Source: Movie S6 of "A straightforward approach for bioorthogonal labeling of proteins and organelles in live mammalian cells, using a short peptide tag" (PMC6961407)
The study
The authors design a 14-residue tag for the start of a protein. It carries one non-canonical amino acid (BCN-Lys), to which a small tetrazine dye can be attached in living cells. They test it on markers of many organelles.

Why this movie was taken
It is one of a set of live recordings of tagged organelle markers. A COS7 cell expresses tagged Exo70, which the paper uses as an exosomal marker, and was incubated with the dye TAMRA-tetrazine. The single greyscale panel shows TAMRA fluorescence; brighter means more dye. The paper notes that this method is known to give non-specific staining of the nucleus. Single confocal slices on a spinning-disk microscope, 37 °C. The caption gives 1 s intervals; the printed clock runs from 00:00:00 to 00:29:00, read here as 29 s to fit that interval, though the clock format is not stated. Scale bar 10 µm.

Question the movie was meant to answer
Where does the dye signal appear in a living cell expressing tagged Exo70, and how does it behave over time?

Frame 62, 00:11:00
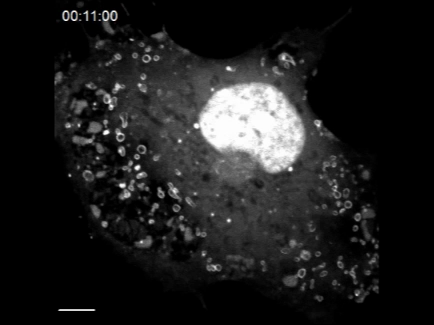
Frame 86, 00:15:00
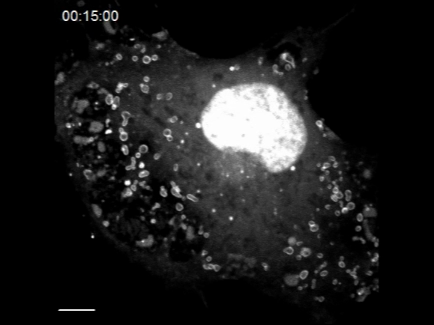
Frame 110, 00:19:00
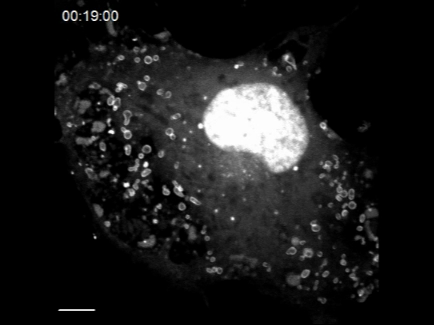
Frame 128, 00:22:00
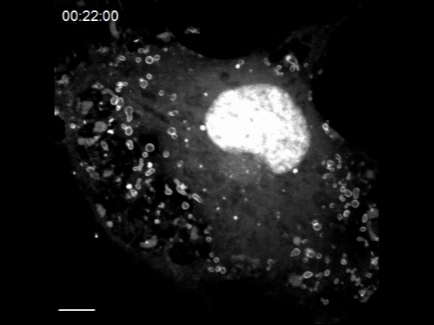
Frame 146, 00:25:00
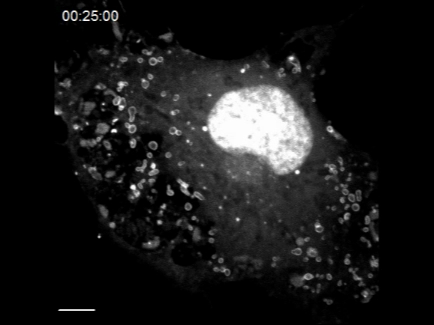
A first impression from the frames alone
A ring keeps its filled interior while the cytosol around it empties. Seen: a dark spot is already present against this ring by 11 s. It widens from about 15 s until a haze-free bay nearly surrounds the ring by 25-29 s. The ring interior stays about as bright as nearby cytosol while signal just outside the rim is close to nothing. Inference: the ring encloses dye-bearing material. It could be a cytosol-filled protrusion or fold of the cell surface cut across, with the void being outside medium under or over the cell. It could also be a vesicle with dye in its lumen inside an expanding vacuole-like space. In other cells overexpressed Exo70 induces protrusions (cited in the notes). If this applies to many rings, the 'organelles' would partly be surface architecture, which changes what the marker shows.

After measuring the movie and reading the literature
Dark bay opens around an Exo70 ring
In one cell loaded with tagged Exo70, a dye-free space slowly opens around a bright ring, and the grey centre of that ring, which looks like enclosed cell fluid, is more likely blur from the top and bottom of a hollow shell.

First, what is missing: nothing here can settle depth or content. There is one cell, one slice, no soluble protein, no outside dye, and the blur was assumed, not measured.

The reader's observation holds. A haze-free bay opens beside the largest isolated ring and finally nearly surrounds it: local signal falls from about 35 to the display floor while cytosol falls 69 to 53, and the dark area grows from 0 to about 32 µm2. A second bay at the lower edge grows in parallel, so 2 of 2 measured bays grow. The ring centre meanwhile fades to 0.82, matching rim (0.80) and cytosol (0.82); the surround falls to 0.12. Bleaching cannot make the bays, though the clipped black level hides any faint remainder.

The time scale probably needs correcting. Movie S4, captioned at 10-minute intervals, has the same clock layout and reads 00:10:00 and 02:59:59. Read so, this recording lasts 29 minutes, against the caption's 1 s interval.

The inference that the ring encloses dye-bearing cytosol is not supported. In the single image held over frames 62-67 the focus differs: nuclear texture changes and neighbouring structures appear or vanish. There the ring is widest and its centre falls to 24 against cytosol of 64-69; the next image restores the grey centre. A cytosol-filled bulb should not look darker than cytosol. In all, 3 of 4 hand-picked rings hollow in one focus-shifted image, one of them embedded in cytosol; the fourth never does. A simulated empty shell gives a dark centre at its equator and a half-bright one about 0.5 µm away under a moderate blur.

Evidence against me: one image per ring; at frame 59, also out of focus, the target's centre about equals cytosol; the ratio is otherwise steady, as a filled body would give; a broader assumed blur predicts a brighter equator than seen; and the 2D fit slightly prefers a filled interior. I put the hollow shell at about 60%.

What the bays are is untested. Outside medium entering the slice beside a thinning edge is the simplest reading; a swelling vacuole is possible. That this ring is a surface structure is not excluded: Fig. 6a,b shows rings on or beyond the cell outline, and Exo70 overexpression is reported to induce protrusions. At about 1.9 µm it is far larger than one exosome (30-150 nm).

The nearest known result is the source's own ring profiles, with brighter-than-outside centres in maximum projections. What is left as new is a bay of unknown identity in one cell. A fast z-stack with an extracellular dye would settle both parts.

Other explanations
Cytosol-filled surface protrusion cut across: about 22%. For: grey centre in most images, fading like cytosol, about equal to cytosol at frame 59; Fig. 6a,b shows rings on or beyond the cell outline. Against: centre far below cytosol at frames 62-67.
Vesicle with dilute dye in its lumen: about 13%. For: the blur fit leaves an interior of 31 at frame 65 and about 50 later. Against: that model is two-dimensional and ignores the caps.
For the void. Expanding intracellular vacuole or macropinosome: about 30%. For: round outline of void 2, enclosed by faint haze. Against: no bright rim seen, although the free cell edge has no bright rim either, so this is weak; no fluid-phase dye.
Focus drift alone: about 15%. For: focus steps occur; nuclear area above threshold falls 10%, which bleaching could also explain. Against: edge haze strengthens while the voids grow, and ring radius is stable.
Bleaching or compression alone: under 5%. Cytosol loses about 20%, the surround about 88%.

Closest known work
Nearest: PMC6961407 (source; passages and figures opened). Same: Exo70 rings with brighter-than-outside centres. Left as new: only the opening of the bays over time and the change of the ring centre with focus, in one cell.
PMC6949295 (passages opened): overexpressed GFP-Exo70 induces filopodial protrusions; it cites Zhao 2013 (not opened) for membrane curvature. Differs: filopodia, not micron rings or voids.
PMC10813805 (passages opened): exosomes 30-150 nm, Exo70 found in them; the ring here is about 1.9 µm across, so it is not a single exosome.
PMC3531403 (search abstract only): Exo70 on caveolin-1 vesicular structures after detachment.
PMC5490010 (search abstract only): transcellular tunnels in endothelium, a loose parallel.

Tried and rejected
The 2D disc-plus-shell fit prefers a filled interior only slightly over equal inside and outside (rms 15.2 against 16.0 at frame 170; 19.7 against 20.0 at frame 65), so it gets little weight, though its direction is against my reading. Two runs crashed. An automatic ring survey at frame 65 (28 candidates) was selected on dark centres and contained false rings, so its medians are not used. Of four hand-picked rings three hollow in one focus-shifted image and r176 does not; some r163 and r120 readings (radius 1.5-2.0 px, ratios 0.86-1.10) are mis-locked or capped views rather than rings. Spot blur fits mostly failed.

